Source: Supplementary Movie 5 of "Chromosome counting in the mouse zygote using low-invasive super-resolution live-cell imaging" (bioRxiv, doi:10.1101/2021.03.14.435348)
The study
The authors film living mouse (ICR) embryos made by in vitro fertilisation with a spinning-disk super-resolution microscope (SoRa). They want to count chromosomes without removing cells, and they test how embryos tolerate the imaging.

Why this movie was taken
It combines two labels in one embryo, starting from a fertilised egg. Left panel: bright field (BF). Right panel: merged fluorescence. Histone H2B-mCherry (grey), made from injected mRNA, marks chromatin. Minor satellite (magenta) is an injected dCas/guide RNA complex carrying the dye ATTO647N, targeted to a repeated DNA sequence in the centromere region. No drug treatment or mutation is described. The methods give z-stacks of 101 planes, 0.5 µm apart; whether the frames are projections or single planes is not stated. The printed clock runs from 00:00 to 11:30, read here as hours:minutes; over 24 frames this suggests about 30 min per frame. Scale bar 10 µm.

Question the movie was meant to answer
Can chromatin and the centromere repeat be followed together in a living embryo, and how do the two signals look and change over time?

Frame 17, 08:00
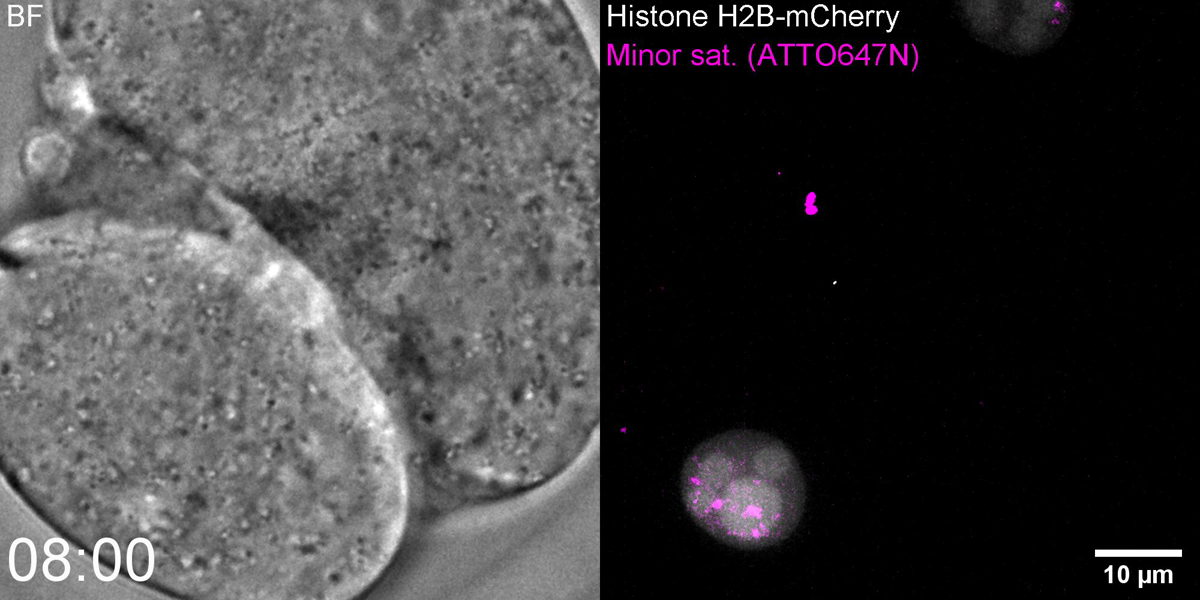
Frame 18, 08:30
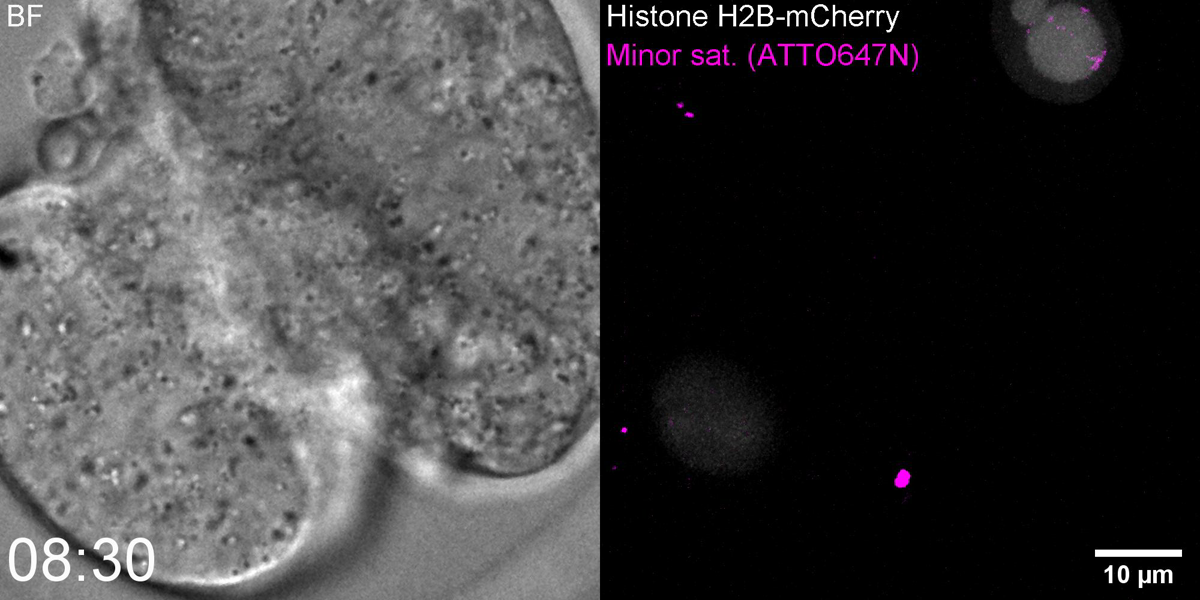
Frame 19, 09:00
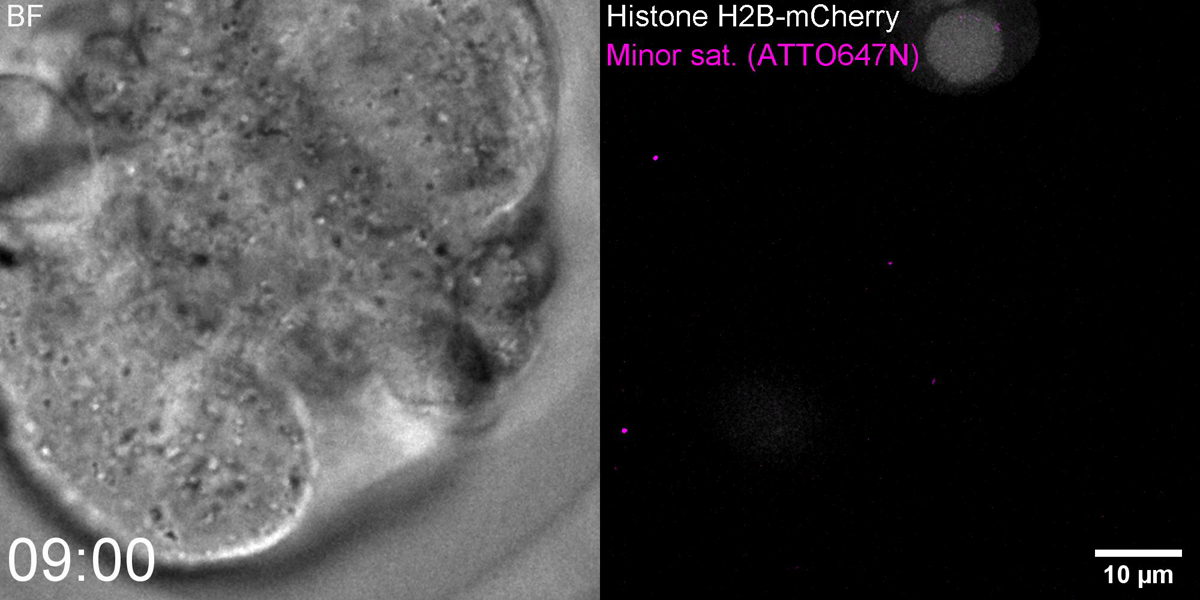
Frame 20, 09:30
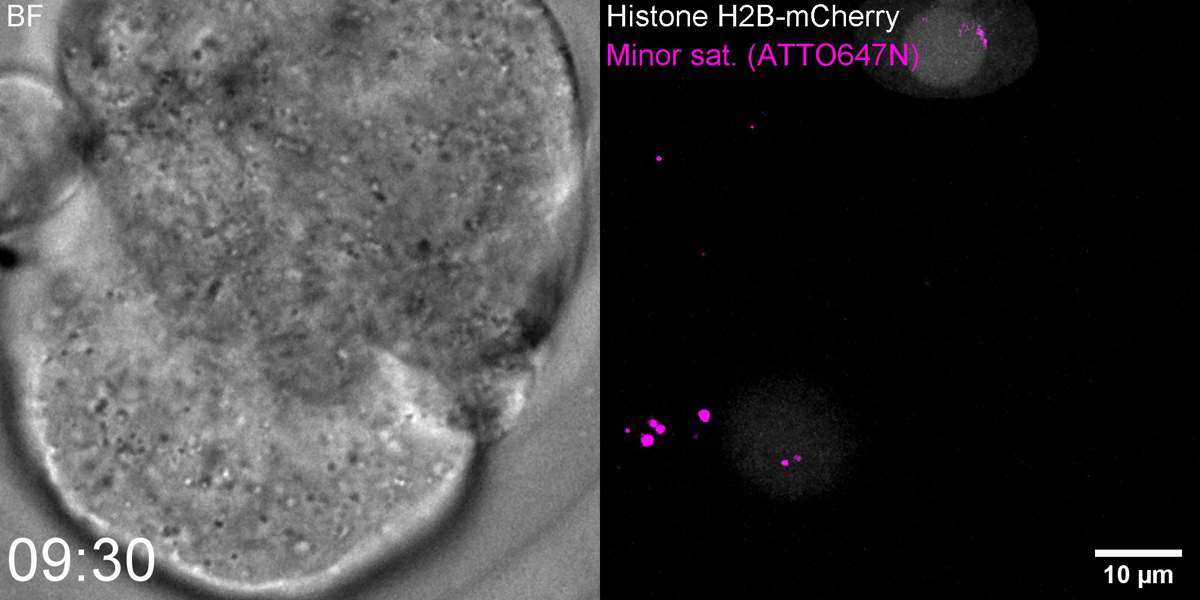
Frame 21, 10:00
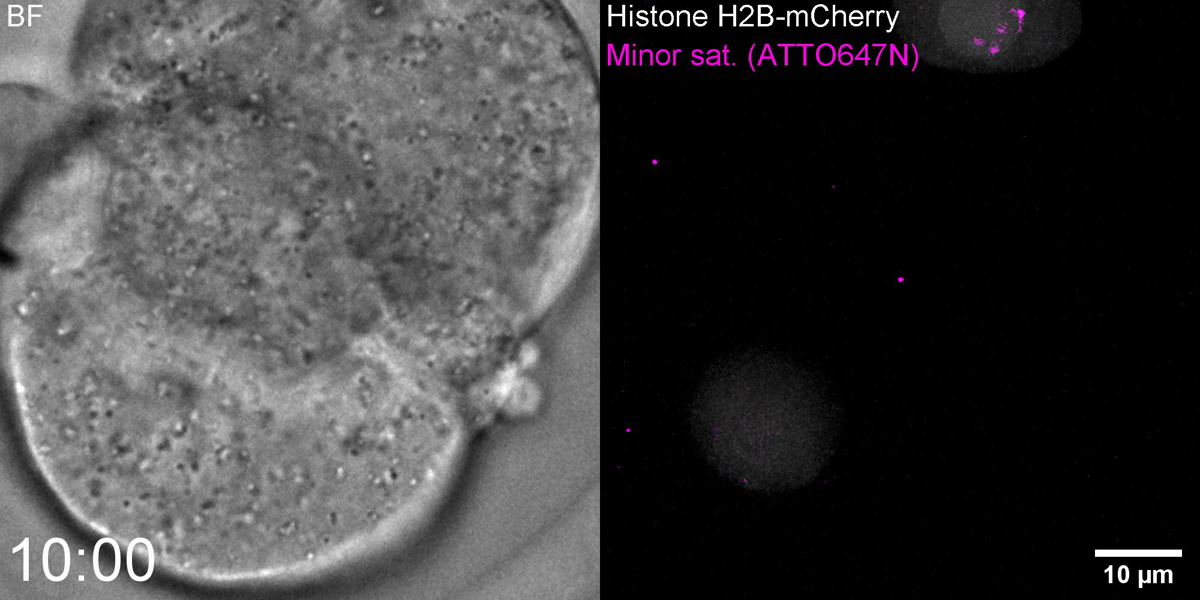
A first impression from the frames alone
H2B-filled discs return after division, then fade over about 2.5 hours while the chromatin brightens and the body persists. Seen: discs are present at 08:00, and the upper one stands out strongly at 08:30. By 11:00 only a shallow rise remains, although bright field still shows a body 9-10 µm wide. Known: two-cell mouse nuclei enter S phase early in interphase. Inference: DNA replication may draw down stored histone, which would make disc contrast an indirect readout of histone demand. This is the reverse of the zygote, where discs grew. Changing depth complicates the reading, but body and chromatin changed in opposite directions.

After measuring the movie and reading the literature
Histone leaves nucleolus-like bodies after first division
In two of four newly formed nuclei measured (one in each of two mouse embryos), fluorescent histone filled the round nucleolus-like bodies after the first division and then lost its contrast there within about two to three and a half hours of division, while the bodies remained; the cause, including DNA replication, was not tested.

Nucleolus precursor bodies (NPBs) are the compact spheres in early embryonic nuclei. The first reader saw histone H2B fill them after the first division and fade, and proposed that DNA replication uses up stored histone. Replication was not tested: there is no marker, inhibitor or raw z-stack.

The loss of contrast is measured in 2 of 4 daughter nuclei, one in each of two embryos. In Movie 5's upper nucleus, disc-to-nucleoplasm ratio fell from 3.1-3.9 at 08:30-09:00 to 1.4 at 11:00-11:30. Disc signal halved from 88 to 40; nucleoplasm rose from 20.5 to 29. The body was still there in bright field. Discs were not magenta, and not saturated in the frames checked. In Movie 1's right nucleus, four of four bodies had ratios of 1.8-2.5 at 30-70 minutes after late anaphase and 0.96-1.22 at 110 minutes, leaving rims.

The other two nuclei do not support it. Movie 5's lower nucleus shows discs once, then dims and returns as the embryo shifts. In Movie 1's left nucleus, disc and nucleoplasm dimmed together and the ratio stayed about 2-2.7 to 110 minutes. That signal is weak and the fit poor, but it argues against a fixed timetable shared by sister nuclei.

Replication demand is possible but not favoured. Absolute disc signal falls from the first filled frames as projected nuclear area grows about 70%, while summed H2B does not fall, so redistribution fits and bleaching does not. Summed H2B rises strongly only after about 200 minutes, when the right nucleus's bodies have already lost contrast. Yet the sharper drop at 70-110 minutes lies near the S-phase onset I recall, so a link is not excluded. The contrast with the zygote fails: Movie 5 zygote disc and nucleoplasm brightened together without a ratio trend, and Movie 1's zygote disc declined slightly.

In Movie 3 a centromere probe also fills bodies of one daughter nucleus; there nucleoplasm darkens more than discs. Hand-placed regions make this qualitative.

The paper does not describe the event. Fig. 3 and Supplementary Fig. 5 skip it, Fig. 4B shows a rimmed end state, and Figs 6-7 show no interphase H2B. The nearest paper opened, PMC6165600, reports tagged H2B in cancer-cell nucleoli. I did not find timed loss from two-cell NPBs in eight searches... of which reading was by keywords.

Verdict: a transient in two nuclei of two embryos, most likely redistribution of excess label; mechanism unknown.

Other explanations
(a) Replication draws down stored histone (about 15%). For: the right-nucleus drop at 70-110 min is near where I recall two-cell S phase starting (memory; my search, a check, gave no timing I read). Against: absolute disc signal falls earlier; the large rise in nuclear H2B comes after emptying; the sister nucleus, expected to be near-synchronous, kept its ratio to 110 min; no clear disc refilling late in Movie 1 (ratios 0.8-1.3), though label itself declines then. (b) Depth, projection or optics (about 20%). For: explains Movie 5 lower nucleus and may explain the Movie 1 left nucleus; Movie 5 embryo shifts throughout. Against: disc and nucleoplasm diverge inside one nucleus in two embryos. (c) NPB composition or binding changes (about 13%). Not tested. Movie 3 shows only that a non-histone probe's discs stay while nucleoplasm darkens (hand-placed 62.9/55.6 at 04:50, 17.4/3.9 at 07:50, not always the same body), with absolute disc signal also falling. (d) Bleaching (about 2%): would not spare the nucleoplasm; Movie 1 sum does not fall in this window.

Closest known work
Nearest: PMC6165600 (opened at keywords): overexpressed H2B-ECFP sits in the nucleolus of ~40% of DLD1 cells, depends on nucleolin-rRNA, discussed as handling excess histone. Same: tagged H2B held in nucleoli. Left as new here: the time course of loss from NPBs after the first embryonic division, in 2 nuclei. PMC6101414 (opened at keywords): H2B-mCherry with EGFP-NPM2 live in mouse zygotes; passages read do not describe H2B inside NPBs. PMC8194155 (opened at keywords): H2B-mCherry FRAP in zygotes and two-cell embryos; passages returned say nothing on nucleoli. PMC5440048 (opened at keywords): eGFP-H2B FRAP in zygotes, nucleoli marked, no nucleolar time course seen. PMC11065130 (review, opened at keywords): NPB biology; no histone emptying in passages. PMC3049323: not opened, search abstract only, nucleolin and histone FRAP.

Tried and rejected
Magenta bleed-through: rejected. Saturation: none in discs, frames 18-22. Bleaching: Movie 1 projected sum does not fall. Movie 5 lower nucleus as a second case: rejected, depth confounded. Movie 1 left nucleus: automatic thresholding failed; a hand-seeded fit found no ratio fall, so it is reported as against, with low signal and fitted radius at its limit of 30 px. Movie 1 frame 52 is blank and the automatic mask failed at frame 51; both skipped. After contrast is lost, disc fits follow rims less reliably. My first draft's wording of a 'set time' and of the event repeating clearly was withdrawn.

